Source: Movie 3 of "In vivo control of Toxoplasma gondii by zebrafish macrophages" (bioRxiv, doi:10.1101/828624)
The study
The authors set up a zebrafish larva infection model for the parasite Toxoplasma gondii. They inject tachyzoites (the fast-growing form) into the hindbrain ventricle of larvae 3 days after fertilization, keep the larvae at 33°C, and study parasites and host white blood cells by live imaging and electron microscopy.

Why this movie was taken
It follows parasites and macrophages together in a living, anaesthetised larva. The larva is transgenic mpeg1:G/U:mCherry, so macrophages are red; the injected parasites are type I (RH strain) expressing GFP, green. No drug treatment is stated for this movie. Single panel, confocal time-lapse; each frame is a maximum projection of 24 of 60 optical sections (2 µm sections according to the legend). Frames are 8 min apart, 16 frames over 2 h. The printed clock is hours:minutes after infection, 01:48 to 03:48. Scale bar 10 µm.

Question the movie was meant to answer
How do macrophages and parasites behave towards each other over this period, and does the shape, position or fluorescence of either change?

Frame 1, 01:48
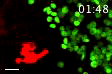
Two cell populations share the infected hindbrain of this larva: host macrophages, reporting mpeg1 promoter activity through mCherry, and injected GFP-expressing Toxoplasma tachyzoites. The tachyzoite is an obligate intracellular parasite. In cultured cells it glides on its own actin-myosin motor, invades actively and divides inside a vacuole that resists lysosome fusion. A parasite that a macrophage instead engulfs is usually carried into a phagosome that acidifies and digests it. Both routes put a parasite inside a macrophage, so the movie has to be read through what follows: whether parasites stay compact and GFP-bright, or round up and fade.

At 01:48 the two populations are still mostly apart. Dozens of tachyzoites, each about 4–5 µm long, lie singly or in loose clumps, probably in the ventricular fluid. Their GFP shows that most still hold intact cytoplasm; the dimmer ones may be deeper or already damaged. One macrophage, roughly 20 µm across, sits at the edge of the crowd and extends a thick arm toward it, with about 10 µm still separating the tip from the nearest parasites. It contains no obvious GFP. The arm suggests sensing or migration toward the parasites, but one frame cannot show direction. A rounded, mCherry-poor area in its upper lobe could be a vacuole, the nucleus or a fold.

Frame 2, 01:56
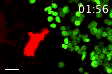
The macrophage is crawling, and this interval brings it closer to the parasites. Its body has advanced roughly 8–9 µm in 8 min, about 1 µm/min. The trailing process has been withdrawn, and the lobed cell has become an elongated one with a blunt rear and a narrow leading protrusion. That polarity fits actin-driven extension in front with actomyosin contraction behind, though neither is labelled here. The new protrusion points toward a different parasite group from the earlier arm and ends only 2–3 µm from its nearest member, with no contact visible. Such re-aiming could be chemotaxis to parasite or damage signals, or just ordinary patrolling; one step cannot separate them.

The tachyzoites keep their arrangement and their GFP, so it is the macrophage that closes the gap, with no sign of parasites gliding toward it. The mCherry-poor area is gone, which favours a transient fold or gap between lobes over a lasting vacuole, although overlying cytoplasm could hide one.

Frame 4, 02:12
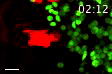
The first macrophage keeps re-aiming, now toward the main parasite crowd. It first withdraws its rear by about 9 µm, shortening into a compact cell, and then pushes out a broad new front about 9 µm long. The dim tip is probably a thin, actin-driven lamella. No GFP shows inside the cell at 02:12, so there is no direct sign of uptake.

Two bright tachyzoites that led the facing edge of the crowd until 02:04 are gone by 02:12, from a place only a few micrometres beyond the new front. Another bright one deeper in the crowd also leaves its place and an elongated one appears farther along, while the neighbouring cluster keeps its pattern. Gliding is plausible: in Matrigel, moving tachyzoites of this strain average about 0.6 µm/s [PMC3906025], ample to cover 10–20 µm between frames. A push from an unseen lamella, local fluid movement, or rapid engulfment of one of the leading pair could also explain it; the moment itself falls between frames.

A second macrophage spread over the solitary parasite by 02:04, giving mixed GFP and mCherry signal, then largely withdrew by 02:12. The parasite stays where it was, still overlapping the macrophage's edge. That could be contact, early uptake, or one cell lying above the other in the projection.

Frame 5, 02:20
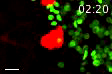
The first macrophage has reached the edge of the parasite crowd and now carries a GFP focus about 3 µm across just behind its leading edge, the first candidate for uptake by this cell. Its trailing end and narrow rear extension have pulled in by 8 µm or more while the front gained only about 3 µm, so rear contraction dominated and left a compact, wedge-shaped cell. The apex now abuts a dim tachyzoite. The focus is smaller than a free tachyzoite. The parasites still nearby all remain in place, but two bright ones vanished from just ahead of this front before 02:12, so one of them, or a fragment, is a possible source; its entry was not seen. The focus could be a phagocytosed parasite or fragment, an actively invading tachyzoite, or one lying above or below the cell in the projection. Staying with the macrophage as it crawls would favour internalization.

The second macrophage has left the solitary parasite, which remains at its place at the edge of view with GFP still visible; that weakens the earlier possibility of uptake. It now overlaps the end of the bright cluster, where mixed signal suggests contact.

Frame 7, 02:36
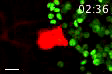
The GFP focus in the first macrophage brightens at 02:28 and is almost gone by 02:36, leaving a faint trace. At 02:28 it had also moved about 2 µm inward, in step with the rearward shift of the cell body, while free parasites beside it stayed still; that co-movement favours internalization. Bright free tachyzoites hold their GFP and dim ones fade only slowly, so bleaching cannot explain so fast a loss. Nor does mCherry hide GFP here: parasites overlapped by the second macrophage stayed visible. If the parasite or fragment was engulfed, the loss fits phagosome acidification, since EGFP dims as pH falls toward its pKa of 5.9 [PMC4207750]; oxidants or digestion could add to it. A shift in depth is less likely, as the projection probably spans almost 50 µm. The front gained about 3 µm, bringing a pointed protrusion within about 1–2 µm of a bright, stationary tachyzoite.

The second macrophage withdraws from the cluster and leaves view; the cluster remains GFP-bright, so that contact produced no visible uptake.

Deeper in the crowd, a slender tachyzoite present from the start becomes a rounded body, while a dim elongated neighbour just beyond its end, already there at 02:20, brightens. The first probably tilted or shortened and the second moved or turned into better view; parasite division takes hours inside host cells.

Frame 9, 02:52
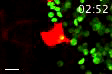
The first macrophage makes contact with the bright tachyzoite it was approaching, and probably takes in something beside it. At 02:44 its protrusion overlaps the bright parasite, a smaller GFP focus lies within the protrusion, and a thin mCherry extension reaches past the parasite over a dimmer tachyzoite behind it. By 02:52 the protrusion has thinned to a narrow process still touching the bright parasite, which keeps its place, size and GFP. The dimmer tachyzoite, however, is gone from its place.

A bright GFP focus about 3 µm across now sits at the process's base, about 5 µm inward of the small focus and 12 µm from where the dimmer parasite lay. The GFP gained inside the cell is of the same order as that lost from the dimmer parasite and the small focus together. This is the closest the movie has come to an outside-to-inside sequence, and it fits engulfment followed by inward transport of a new phagosome. The transfer falls between frames, so a previously hidden parasite remains possible. A second, fainter patch lies beside the bright focus, suggesting more than one GFP-containing object in the cell; the earlier focus need not have reappeared.

The macrophage also extends a broad lobe almost to the neighbouring cluster, while a macrophage, perhaps the second one returning, touches that cluster's far end. Those tachyzoites stay GFP-bright.

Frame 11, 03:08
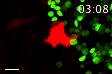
The first macrophage spreads over the bright tachyzoite it had only been touching, in what looks like the start of wrapping. At 03:00 mixed GFP and mCherry signal caps the parasite's near side. By 03:08 the thin process has become a broader front, faint mCherry reaches past the parasite over a dim neighbour, and mixed signal outlines much of its near edge. The parasite stays in place and GFP-bright, its outline merging with the dim neighbour's. A partial phagocytic cup, in which actin pushes membrane around the target, fits best; active invasion or overlap in the projection remains possible, and closure is not shown. The rear draws in by several micrometres, bringing the cell body toward the contact.

The internal GFP focus dims by 03:00 and is lost by 03:08, while free bright tachyzoites keep their signal. This repeats the fast loss seen at 02:36 and again fits acid quenching or breakdown of an engulfed parasite or fragment, with a shift in depth less likely.

The cluster beside the broad lobe remains intact. Deeper in the crowd a compact, bright tachyzoite comes into view among dim, hazy ones, so intact parasites still move or turn there.

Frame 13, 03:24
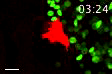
The first macrophage abandons the wrapping attempt on the bright tachyzoite. By 03:16 it has pulled back, leaving that parasite about 4 µm outside with unchanged size, rounded outline and GFP. Any phagocytic cup was therefore partial and did not close. Incomplete wrapping or poor adhesion could explain that, as could mere overlap in the projection.

The dim neighbour covered at 03:08 is missing, however, while a faint mixed-signal patch appears inside the macrophage, about 9 µm inward. The retreating cell may have taken that parasite instead, again the dimmer one rather than the bright one. The patch is lost by 03:24, which fits quenching or digestion, though its signal was weak to begin with and dim parasites out of reach are also fading: the solitary one loses about half its GFP in this interval.

A second mixed patch at 03:16, in an arm pushed toward the elongated tachyzoite, was overlap: the dim parasite there shows through the overlying mCherry and is still in place, with its GFP, when the arm withdraws. By 03:24 the macrophage has swung back beside the released parasite and touches the nearest cluster member. Its protrusions thus repeatedly sample parasites, with most bright ones left outside and GFP-positive.

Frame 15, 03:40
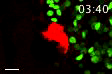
The macrophage keeps sampling parasites, and one dim tachyzoite becomes another, weaker uptake candidate. At 03:32 a broad shoulder spreads over the dim tachyzoite beside its upper tip, whose GFP falls almost to background, and a very faint mixed GFP–mCherry patch shows about 5 µm inward. By 03:40 the shoulder has withdrawn, but neither parasite nor patch is visible. Engulfment followed by GFP quenching fits, as do displacement or fading of an already damaged parasite. Masking by mCherry does not, since this parasite showed through an overlying arm at 03:16. Fading is a serious alternative: the solitary dim tachyzoite, which the macrophage never reached, is almost invisible by 03:40 too. No surviving intracellular parasite is seen.

The bright cluster member loses its mixed-signal edge as the macrophage backs off, remaining bright and outside after at least 16 min at the contact. The rounded tachyzoite released earlier also stays bright and free. Elsewhere in the crowd, a slender bright body replaces a dim round one, probably an intact parasite moving or turning into view.

The macrophage reshapes while largely holding its position: its lower process shortens, then extends about 6 µm past the rounded parasite by 03:40. Its protrusions probably redirect through local actin assembly, and being next to a parasite does not by itself lead to uptake.

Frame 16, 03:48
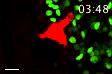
The macrophage switches to another group of parasites. It withdraws its lower process by about 5 µm from beside the rounded tachyzoite and sends a new arm about 10 µm from its upper shoulder, at least 1 µm/min, until the tip nearly touches two GFP-bright tachyzoites. Actin assembly probably drives the arm while contraction retracts the old process. The arm's swollen, dimmer tip contains mCherry-poor spots, which could be gaps between ruffles, forming macropinosomes or vacuoles; none holds clear GFP, so they are not evidence of uptake.

The rounded tachyzoite and the nearest cluster member stay outside and bright despite repeated contact. Over these two hours, the macrophage mostly probes and releases bright parasites. A few small GFP foci appeared within its outline and were lost within minutes while free bright parasites kept their signal, which fits uptake followed by quenching or digestion, but the projection cannot prove it. No bright parasite persists or multiplies visibly inside it, though parasite division would normally take longer than this movie.

The parasites themselves have split into two fates. Bright, compact ones keep their GFP from start to end, whereas many dim, rounded ones have faded or disappeared, including some no macrophage was seen to touch. That difference suggests that many dim ones were already damaged and leaking or losing GFP, although bleaching or depth could add to it.

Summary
Macrophages patrol by pushing out actin-driven protrusions and pulling in their rear, and can engulf what they touch. Tachyzoites can glide, invade or be eaten. From 01:48 to 02:20 the main macrophage crawls roughly 1 µm/min from open space to the edge of a largely stationary parasite crowd; two bright tachyzoites vanish from just ahead of it by 02:12. It then stays there and changes shape, redirecting protrusions from one parasite group to another. Small GFP foci appear within its outline at 02:20–02:28 and 02:44–02:52, and fainter patches at 03:16 and 03:32; each is lost within about 8–16 min. The 02:52 focus appears just as a dimmer tachyzoite under the macrophage's extension disappears. Phagocytosis followed by quenching or digestion of GFP is the likeliest reading; a depth shift is less likely, and mCherry masking is excluded by parasites that stay visible beneath it. Around 03:08 it seems to partly wrap a bright tachyzoite, but has released it by 03:16. A second macrophage touches the solitary parasite and the bright cluster, leaving them GFP-positive. At 03:48 the main macrophage extends a new arm toward two more tachyzoites. Meanwhile many dim, rounded parasites fade, while bright compact ones keep their GFP.

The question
The movie answers this partly. Position and shape are clear for the macrophage: it approaches the parasites (01:48–02:20), then probes them with changing protrusions (02:36–03:48). Most bright tachyzoites hold their places and are visited by it, although a few move, turn or vanish (02:12, 02:36, 03:08, 03:40). Fluorescence changes in two ways. GFP inside the macrophage's outline appears and disappears within minutes (02:20–02:36; 02:52–03:08), suggesting uptake and loss of parasite signal. The first focus also moves with the cell at 02:28, and the second matches the loss of a touched parasite, but each transfer falls between frames, so engulfment, invasion and overlap are not fully separated. Free dim parasites fade far more gradually. Parasite division or survival inside the cell is not shown.

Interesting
First, contact with bright parasites often fails to become uptake. The rounded tachyzoite and nearest cluster member stay bright after repeated contacts (02:52–03:48), whereas dim neighbours disappear when touched (02:52, 03:16, 03:32). The macrophage may take damaged parasites more readily, or bright ones may resist or adhere poorly. I am fairly confident of the contrast in this one cell, less so of selective uptake, because dim parasites also fade alone. Membrane and actin reporters, with live, killed and opsonized parasites, would test it.

Second, dim parasites fade without the main macrophage touching them. The solitary one below the cell declines steadily and is almost gone by 03:48, and the area of dim signal in the crowd falls by about half, while bright ones hold. Unequal fading argues against bleaching alone; loss of membrane integrity is my guess, with depth drift an alternative. Confidence in the fading is high, in its cause low to moderate. Full z-stacks, a viability dye and macrophage-depleted larvae would separate them.

Third, the contacted bright tachyzoite was already rounded before the macrophage reached it, about 5 by 4.5 µm from 02:28 onward, and contact changed neither its shape nor its GFP. It could be seen end-on or be an early-stage swollen cell. In the study's parasite-only movie one tachyzoite rounds up and dims within about an hour, so rounding alone need not mean attack. Confidence that contact did not round it is moderate to high. Three-dimensional shape tracking with a parasite membrane marker would help.

